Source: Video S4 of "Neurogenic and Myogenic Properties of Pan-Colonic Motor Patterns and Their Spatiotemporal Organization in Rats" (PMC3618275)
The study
The authors remove the whole colon from adult male Sprague-Dawley rats, flush it, and film it in a 37°C organ bath of gassed Krebs solution, to describe its movements and test how nerves and muscle control them, partly with drugs.

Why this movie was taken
It is part of the basic description of colon movements; no nerve-blocking drug is mentioned for this recording. The colon is filled with phosphate-buffered saline (with indomethacin, no glucose) and tied to an inflow tube at the proximal end and an outflow tube at the distal end; intraluminal pressure is set at 5 cm water at the start. Single panel, greyscale, camera above, no fluorescent marker: the pale horizontal band is the colon on a dark background, and its width shows its diameter. The visible length is 9.1 cm; 1.3 cm at the proximal end and 1.4 cm at the distal end are out of view. Which side is proximal is not labelled. The video plays in real time; no clock is printed.

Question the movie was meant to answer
How does the diameter of the colon change along its length over time, and do any changes travel, where and in which direction?

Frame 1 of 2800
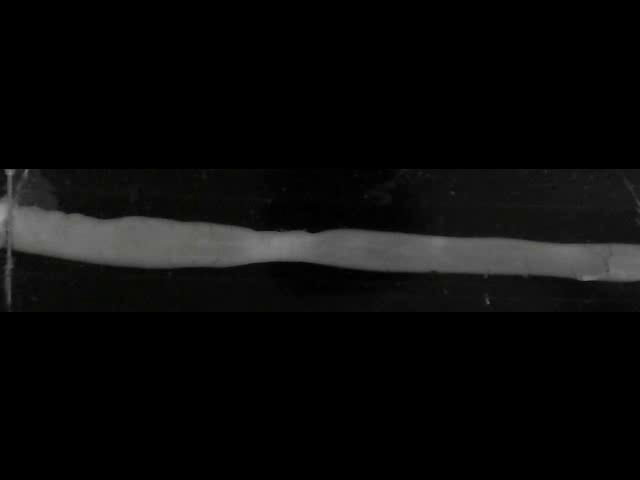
The isolated rat colon is a fluid-filled muscular tube that can generate movement without the brain or spinal cord. Circular muscle narrows it and longitudinal muscle shortens it. Interstitial cells of Cajal (ICC), electrically coupled to the muscle, pace rhythmic contractions. Enteric neurons, from other work, respond to stretch by exciting muscle on the oral side, mainly through acetylcholine and tachykinins, and relaxing it on the anal side, through nitric oxide and purines. Here the 5 cm water starting pressure supplies mild distension, indomethacin suppresses prostaglandin synthesis, and no nerve blocker is mentioned, so neural and ICC-driven patterns are both possible. The test is whether narrowings stay put or travel, and which way.

At this moment the colon is mostly distended, with one short segment near the middle narrowed to roughly two thirds of the width of its neighbours. Its wall looks paler there, as expected if contracted circular muscle thickens it and squeezes fluid aside. The wider half has a slightly scalloped edge near the tie, possibly from shallow local contractions or wall folds. The other half is narrower and smoother, so tone or wall structure probably differs along the organ. One frame cannot separate a travelling ring from standing tone, nor identify the proximal end.

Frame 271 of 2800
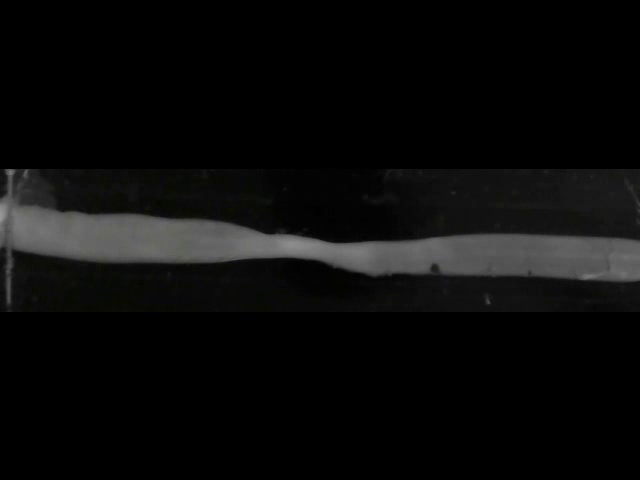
The mid-colon constriction is a phasic contraction rather than just standing tone: its circular muscle first tightens nearly in place, cutting the neck by about a quarter, then recruits muscle on one side. A paler wall zone advances into the narrower, smoother half, and that stretch then narrows, most clearly late in the interval. The original neck stays tight, so the contraction is spreading with a moving front, not yet travelling as a compact ring with relaxation behind it.

Beyond the front, the smooth half widens modestly, probably distended by displaced fluid, perhaps helped by descending inhibition; diameter alone cannot separate these. The opposite half keeps its average diameter, but shallow ripples run along it toward the tie, about one every 85 frames, opposite to the larger contraction. Ripples of rat proximal colon persist when nerves are blocked (PMC11101669), so ICC probably pace these, while enteric reflexes may drive the large contraction. The bend and the dark spot coming into view at the lower border suggest the colon is also twisting or being pulled, probably by longitudinal muscle. If the large contraction is aboral, the wider half would be proximal, which remains a guess.

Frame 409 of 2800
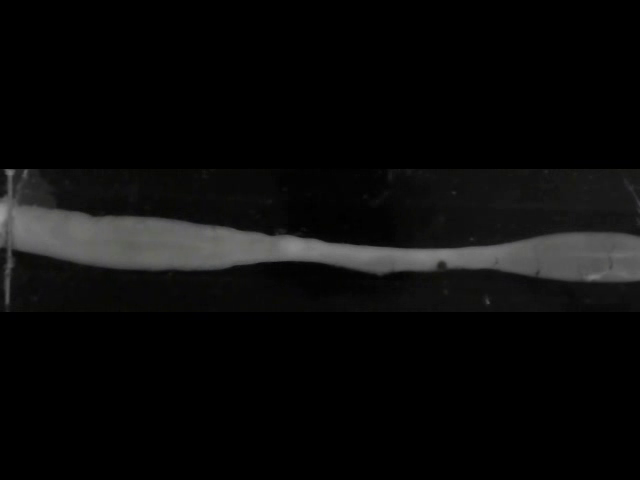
The circular-muscle contraction is now propagating along the smoother half: its front advances fairly steadily by roughly 1.3 cm, narrowing each stretch in turn. Next to the dark spot on the wall, the colon loses about 40% of its diameter, yet the spot itself shifts only about 1 mm. So fresh muscle is being recruited ahead of the front, rather than contracted tissue sliding along.

Ahead of it, the colon bulges about a tenth wider, consistent with fluid being pushed forward into a compliant segment; descending inhibition may help but remains unproven. Behind it, the original neck loosens slightly, and the wider half broadens, most clearly at the end of the interval. Relaxation with refilling or backflow could explain this. The tightest region has therefore shifted toward the front, but a long contracted segment persists, so relaxation lags well behind recruitment. This sustained, one-way spread fits a neurally coordinated propulsive contraction, probably aboral, though myogenic conduction remains possible.

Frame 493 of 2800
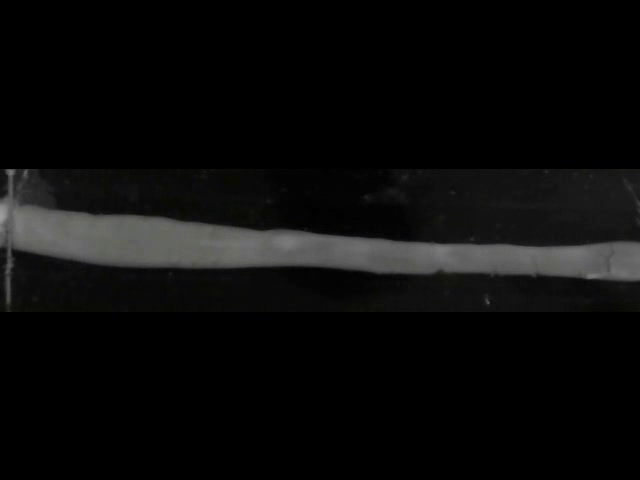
The contraction is now losing its grip: circular muscle in the neck relaxes while the bulge ahead of it empties. From the original constriction past the dark spot, the colon reopens by roughly 40%, and the bulge narrows by about 30%, fastest in the first half of the interval. The side of the bulge nearest the neck narrows most and the far end stays wider, so the front may still be advancing, but weakly, because no tight ring crosses the bulge.

The wider half keeps almost the same diameter, so fluid has probably flowed back from the bulge into the reopening neck, left through the outflow, or both. Elastic recoil could drive this, as could new active contraction; diameter cannot separate them. Excitatory drive is probably waning, and muscle relaxation has now caught up with recruitment. The original neck keeps a pale patch as it widens, so paleness alone is not a reliable sign of contraction.

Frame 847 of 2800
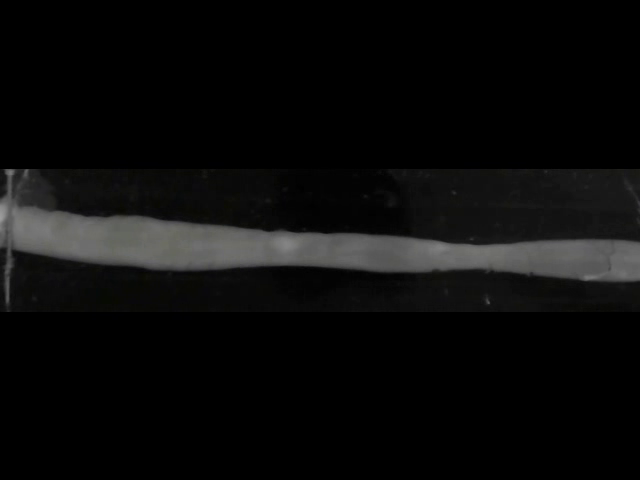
The first contraction clears the smooth half, the segment refills, and then its circular muscle contracts again. Beyond the dark spot, the wall reopens first as a bulge beside the spot while the far stretch stays narrow. That narrow zone then retreats toward the far end as the bulge lengthens. Relaxation therefore follows the same path as recruitment, which makes active contraction a likelier cause of the earlier bulge emptying than I allowed.

Late in the interval, a new, shorter ring forms at the dark spot and shifts about 0.4 cm onward, in the same direction as the first. The colon ahead ends roughly a quarter wider than at the start, as expected if fluid is pushed forward. Refilling may have stretched the wall enough to retrigger the enteric reflex; ICC pacing could also set the repeat.

The wider half stays distended, while fine ripples near its tie and in mid-colon keep running toward the tie. In mid-colon they ride on a shallow narrowing, about a tenth deep, whose deepest part drifts roughly 0.8 cm away from the tie before fading. ICC pacing probably sets the ripples; the slow narrowing could be weak local tone or a faint propagating contraction. Neither empties that half.

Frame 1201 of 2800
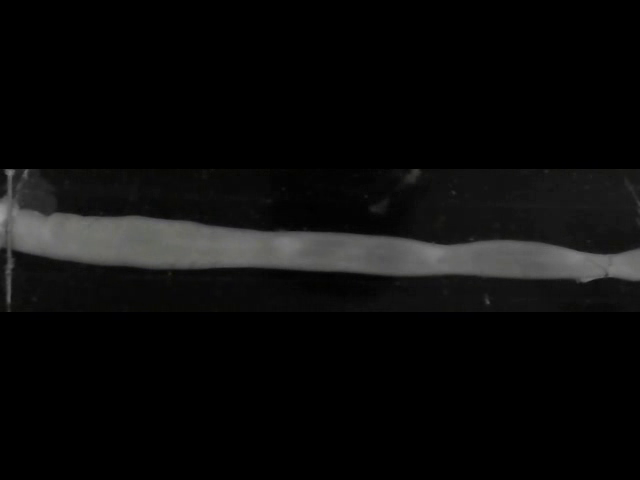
The second contraction becomes a true travelling ring: circular muscle tightens ahead of it while the wall behind relaxes and refills. The ring advances about 1.9 cm toward the far end of the smooth half, covering more than half of that early and then slowing. At a thin dark line across the wall, probably a blood vessel, the colon loses about 40% of its diameter while the line barely moves, so successive muscle is recruited. The wall just beyond the dark spot, where the ring stood at the start, reopens by roughly 40%, a closer pairing of contraction and relaxation than in the first event.

This probably pushes fluid onward, though some may leak back through the open lumen. By the end, a shallow new narrowing forms behind the refilled segment, at almost the same place where the second ring first appeared. A third cycle may be starting from a preferred site, fitting either stretch-triggered reflexes or ICC pacing.

The wider half still does not empty. Its ripples travel: from mid-colon they run toward the tie, while near the tie others run the opposite way, and the two trains meet roughly 1.7 cm from the tie. Two ICC-paced trains colliding would explain this.

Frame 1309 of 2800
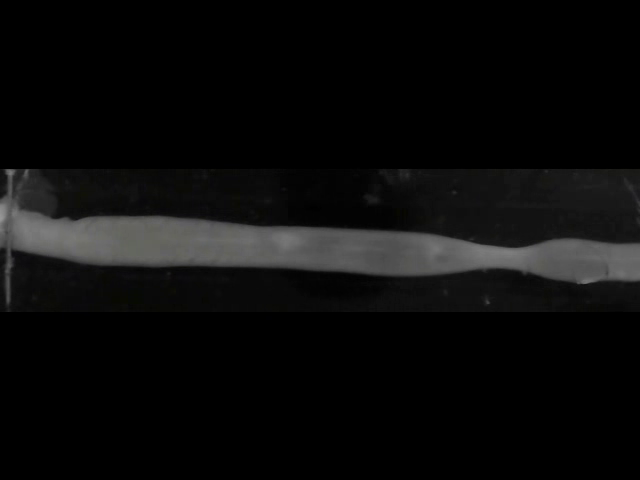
A third cycle is confirmed: the shallow narrowing becomes a propulsive-looking ring, again moving toward the far end. Circular muscle first tightens almost in place, then the ring advances, faster in the second half of the interval, covering about 0.8 cm and ending roughly a quarter narrower than it began. The wall where it started reopens by about a quarter, so relaxation again follows contraction.

Ahead of it, the second ring barely moves on and dissolves near the visible end. The colon at the presumed vessel widens by over half, mostly late, as the third ring closes in and the bulge between the two shifts the same way. Fading excitation in the old ring and fluid pressure from the new one probably combine to reopen it; descending inhibition could help.

Repetition from nearly the same starting site suggests a recurring trigger, either stretch-activated enteric circuits or ICC pacing.

The wider half also starts to contract: the first centimetre beside the tie narrows by about a tenth to a sixth, while mid-colon widens by about a tenth, as expected if fluid is displaced. This is a broad narrowing rather than a ripple, though it has not yet clearly travelled.

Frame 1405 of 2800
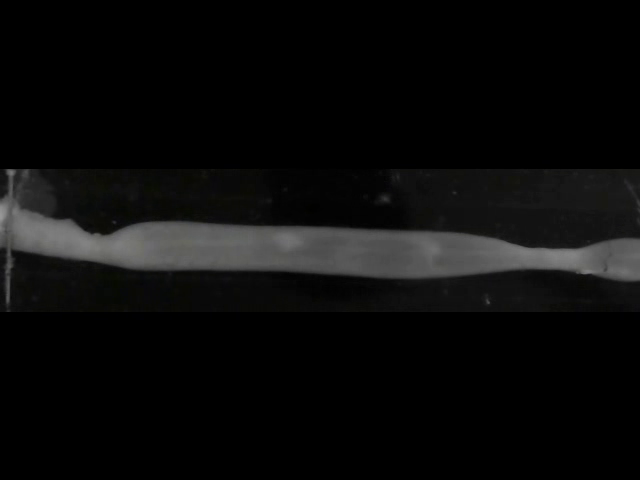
The wider half's contraction now strengthens and moves: circular muscle beside the tie is recruited toward mid-colon. The shoulder of distended wall retreats about 0.7 cm, and the wall just behind it loses more than a third of its diameter, fastest late in the interval. The indentation deepens mainly from one border, so shortening or attachment may be uneven around the wall. The middle segment widens by about a tenth, consistent with fluid displaced ahead.

Meanwhile the third ring travels about 0.6 cm toward the far end and lengthens. Muscle well beyond the dark spot, between the small dark mark and the presumed vessel, contracts and loses nearly half its width, while the wall behind reopens by about a third. The dark-spot region itself widens, so the ring has left its starting site. Both contractions move the same way, strengthening the guess that the wider half is proximal. They run at once, so the colon supports separate initiation sites, perhaps linked by enteric pathways or stretch.

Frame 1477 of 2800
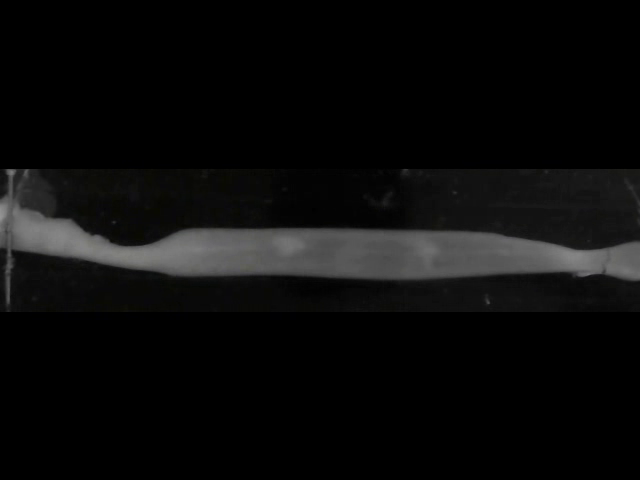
The wider half's contraction is now a propagating front: circular muscle is recruited fairly steadily toward mid-colon, and the distended shoulder retreats another 0.65 cm or so. The newly recruited wall loses about half its diameter, while the stretch behind, back to the tie, stays narrow. Relaxation therefore lags, as in the first event, probably because excitatory drive persists, and a long contracted segment could limit backflow.

At the other end, the third ring moves on and shortens. Its trailing wall reopens by over half across about 0.8 cm, while the colon at the presumed vessel narrows by roughly a third. The middle segment barely widens and its two pale wall patches stay almost still, so fluid is probably shifting along a nearly stationary wall. The reopening stretch can take up fluid displaced by the front, keeping mid-colon distension steady. Stretch-activated enteric pathways could coordinate the pair, but independent pacing would also fit. Shared direction again favours the wider half being proximal.

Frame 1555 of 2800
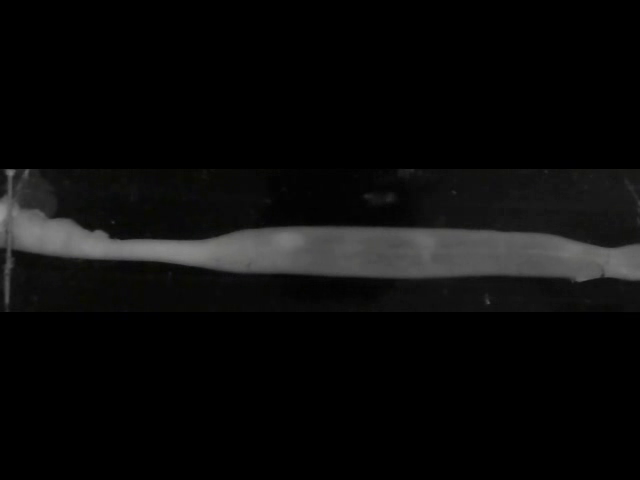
The contraction in the wider half keeps propagating toward mid-colon: its front gains about 0.8 cm fairly steadily, and the newly recruited wall loses nearly half its diameter. Muscle behind the front holds a narrow, almost uniform tube instead of reopening. Toward the tie the wall stays wider and carries a few rounded lobes that keep their places, so they look like gathered wall rather than travelling ripples. Such sustained tone suggests continuing excitatory drive, probably neural, and would resist backflow; myogenic spread remains possible.

The third ring weakens as it nears the visible far end. Its narrowest point shifts a few millimetres to the presumed vessel but becomes shallower, while the wall behind reopens by up to half. Fading excitation and pressure from the oncoming fluid probably both contribute.

Mid-colon scarcely widens, and its pale patches stay put along the length, so fluid seems to pass through rather than accumulate there. The reopening segment probably takes only part of what the long front displaces; some fluid may leave through the outflow or leak backward.

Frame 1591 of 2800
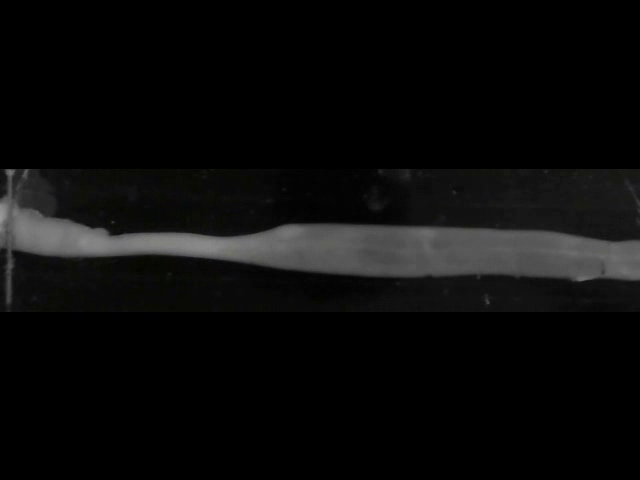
The circular-muscle front keeps moving into mid-colon and now advances almost twice as fast, gaining about 0.7 cm in this short interval. The newly recruited wall narrows by roughly a quarter to a third, while the tube behind it stays at almost the same diameter. Muscle there is still holding its contraction, so the contracted segment lengthens rather than becoming a compact ring. The faster advance could mean stronger excitatory drive ahead of the front or less resistance from the emptying far end. The tube arches slightly, probably from uneven longitudinal pull, and the lobes toward the tie keep their places.

At the far end, the third ring has nearly dissolved: the colon at the presumed vessel reopens by about a quarter, with little sign of a tight ring moving on within view. Fading excitation and fluid pushed from behind probably both open it, perhaps helped by descending inhibition. Mid-colon keeps its diameter, so the reopened end likely accepts some displaced fluid, and the path toward the presumed distal outlet is now less obstructed.

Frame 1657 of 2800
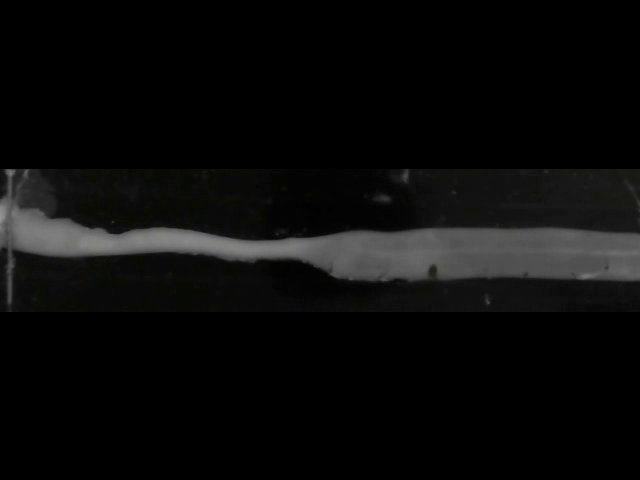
The circular-muscle contraction keeps propagating through mid-colon: its front gains about 1 cm at a fairly even pace, and newly recruited wall loses roughly half its diameter. Muscle behind still holds a narrow tube back toward the tie, with only slight widening partway along, so relaxation continues to lag. This persistence suggests sustained excitatory drive, probably neural, that limits backflow.

Ahead, the far segment gradually widens by about a quarter, erasing the third ring from view, while mid-colon keeps its diameter. Fluid displaced by the front probably passes through mid-colon to fill this relaxing end, perhaps with descending inhibition; outflow cannot be judged.

The colon also appears to roll about its long axis: the dark spot and an irregular border, perhaps the mesenteric attachment, come into view mainly early in the interval, while the mid-colon pale patch fades. Uneven longitudinal shortening or torsion from the advancing contraction could cause this. The spot then stays put along the length, still in distended wall ahead of the front.

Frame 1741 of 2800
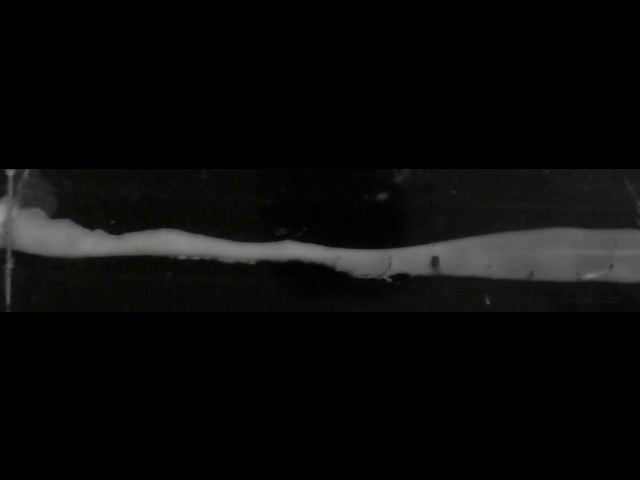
The long circular-muscle contraction has crossed mid-colon and now enters the dark-spot region, the smooth-half zone where earlier short rings began. Its front moves nearly 2 cm, fastest around the middle of the interval and slower later. Just before the spot the colon loses over 40% of its diameter; at the spot it loses about a third. The spot hardly shifts, so new muscle is being recruited in sequence.

Behind the front, muscle still holds a narrow tube back toward the tie, so one contraction now spans more than half the visible colon. Crossing both halves suggests sustained, organ-wide neural drive, resembling the long-distance contractions described in rat colon, although myogenic conduction is not excluded.

Ahead, the already distended far segment widens by only about a tenth, so most displaced fluid has probably left view or the outflow, with some possible leak backward. As the wall narrows, a curved line, probably a vessel, rolls further into view, consistent with continued twisting.

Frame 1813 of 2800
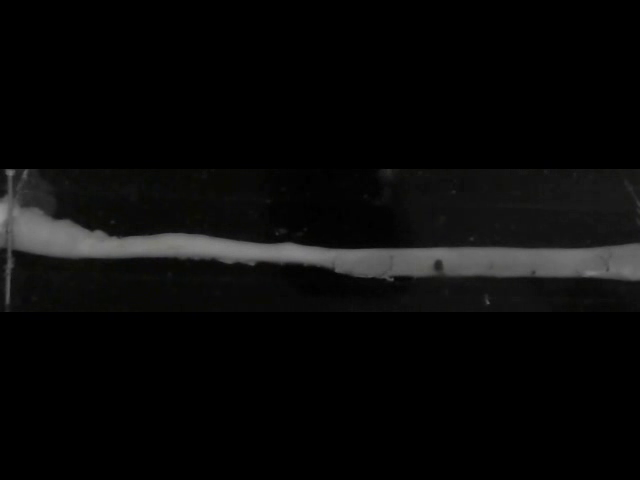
The far segment now empties as the long contraction sweeps to the end of the visible colon. Its diameter falls by about 45%, fastest around the middle of the interval. Narrowing starts on the dark-spot side and reaches the far end last, where a slight flare remains. The front covers roughly 2.4 cm, while the wall marks shift by less than a millimetre, so muscle is probably recruited in sequence.

No tight ring crosses this stretch: it settles into a uniform tube no narrower than the spot region, which itself hardly changes. Elastic recoil as fluid drains could therefore add to active contraction, which may be weaker here.

Behind, the neck just before the spot reopens only slightly and the tube back to the tie stays narrow, leaving little visible room for backflow. Most fluid has probably passed into the hidden end or the outflow. This strengthens the guess that the tie side is proximal, with sustained, probably neural, drive completing an organ-length propulsive contraction.

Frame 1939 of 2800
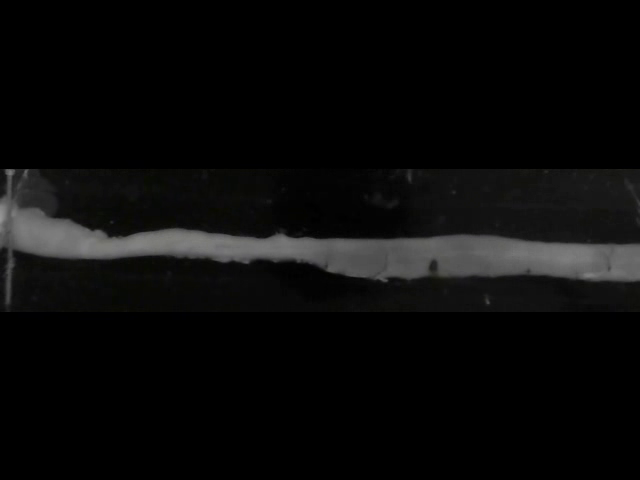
The colon leaves its emptied state: circular muscle in the smooth half relaxes and the segment refills. The dark-spot region widens by about 45%, gradually at first and then abruptly at the end of the interval. The wall toward the far end lags and then widens too, so relaxation again begins nearer mid-colon, where the contraction arrived earlier. The neck before the spot also opens late, while the tube back toward the tie loosens only slightly and still holds most of its tone.

With so narrow a path behind, refilling fluid probably comes partly back from the hidden end or outflow and partly through that tube from the inflow; diameter cannot separate them. Waning excitatory drive, elastic recoil or inhibitory nerves could each allow the reopening. The dark spot shifts under 1 mm toward the tie while the presumed far vessel moves slightly away, so longitudinal muscle may be relaxing as well. A fringe appearing along the neck's upper border suggests further twisting. No new ring has formed yet, although earlier refilling preceded one.

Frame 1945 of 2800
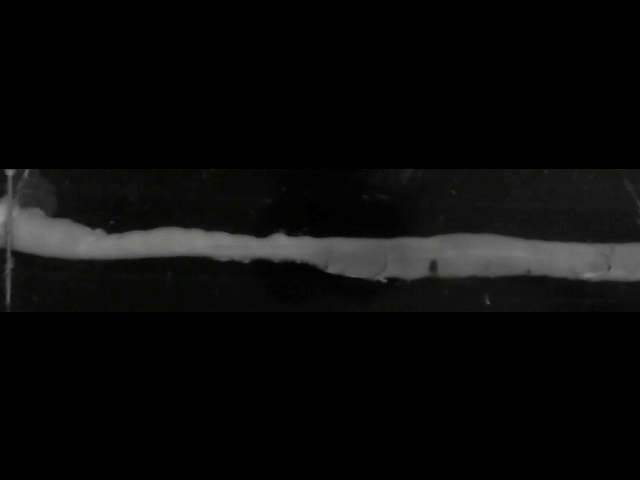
The narrow tube beside the tie now starts to let go of its sustained contraction. Its wall widens by roughly 10-20%, most at the notch next to the still-distended tie end, where the colon was tightest. Circular muscle there is probably losing excitatory drive, and fluid from the tie side, perhaps fed by the inflow, could be stretching it open. This weakens my earlier reading that the tube still holds most of its tone.

Two or three shallow scallops now mark one border of this stretch, while the other stays smooth. They may be local, ICC-paced contractions like the earlier ripples, or wall folds unfolding unevenly.

The neck near mid-colon, the dark-spot region and the far end also keep widening, by about another 5%, and no new ring appears. The release that began abruptly in the smooth half only about ten frames earlier has therefore reached the tie side too. It spans nearly the whole visible colon far faster than the contraction spread. A shared withdrawal of excitatory drive, or a drop in tension felt along the whole tube, could explain this better than a travelling wave of relaxation.

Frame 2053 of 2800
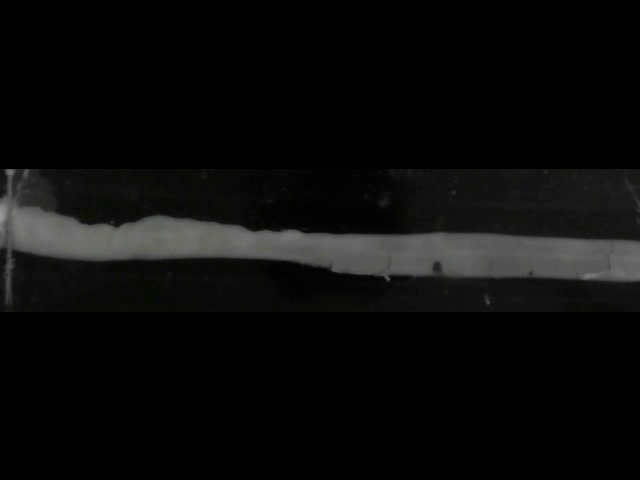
The tie-side half now refills as circular muscle releases its long contraction. The tube widens by about half at its broadest point, mostly in the first third of the interval, then plateaus; the neck toward mid-colon opens by roughly a quarter but remains a partial constriction. This half contracted first yet completes its reopening after the dark-spot region, so excitatory drive probably lasted longer here, although the release itself began almost together. Fluid from the inflow, perhaps with some backflow, likely stretches the relaxing wall.

A regular train of small scallops appears along the reopening tube, spaced about half a centimetre apart, and runs toward the tie. One indentation seems to return at the same place because the next scallop arrives there. This repeated travel makes phasic contraction, probably ICC-paced, likelier than the passive unfolding I also considered. In rat colon such ripples survive nerve block while long contractions do not (PMC11101669), so the two look separable.

In the smooth half, the dark-spot region keeps its diameter and the far end widens by about a tenth, evening out the earlier bulge. The colon is returning toward distension, and no large ring has formed yet.

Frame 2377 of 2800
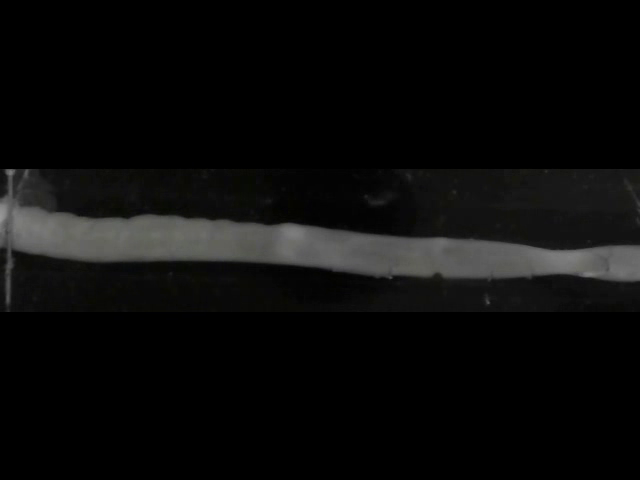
The smooth half starts a new circular-muscle contraction once the colon has largely refilled. Between the small dark mark and the presumed vessel, the wall first dips shallowly, then loses about 40% of its diameter, mostly late in the interval. The ring deepens almost in place and does not clearly travel yet. It begins nearly 2 cm beyond the dark spot, farther along than the earlier short rings, so the trigger is not fixed at one site. Local stretch-activated circuits or ICC pacing could start it. The wall beyond does not bulge, so displaced fluid probably leaves through the hidden end or shifts back.

Meanwhile the mid-colon neck opens gradually by roughly 40%, completing the long contraction's relaxation and joining both halves into one open lumen. From this neck nearly to the tie, shallow ripples march steadily toward the tie, about one every 75 frames and half a centimetre apart, without emptying the wall they cross. They are probably ICC-paced and could mix or slow the contents. The dark spot rolls back to the lower border as the mid-colon pale patch returns, so the twist reverses with relaxation, supporting its link to the long contraction.

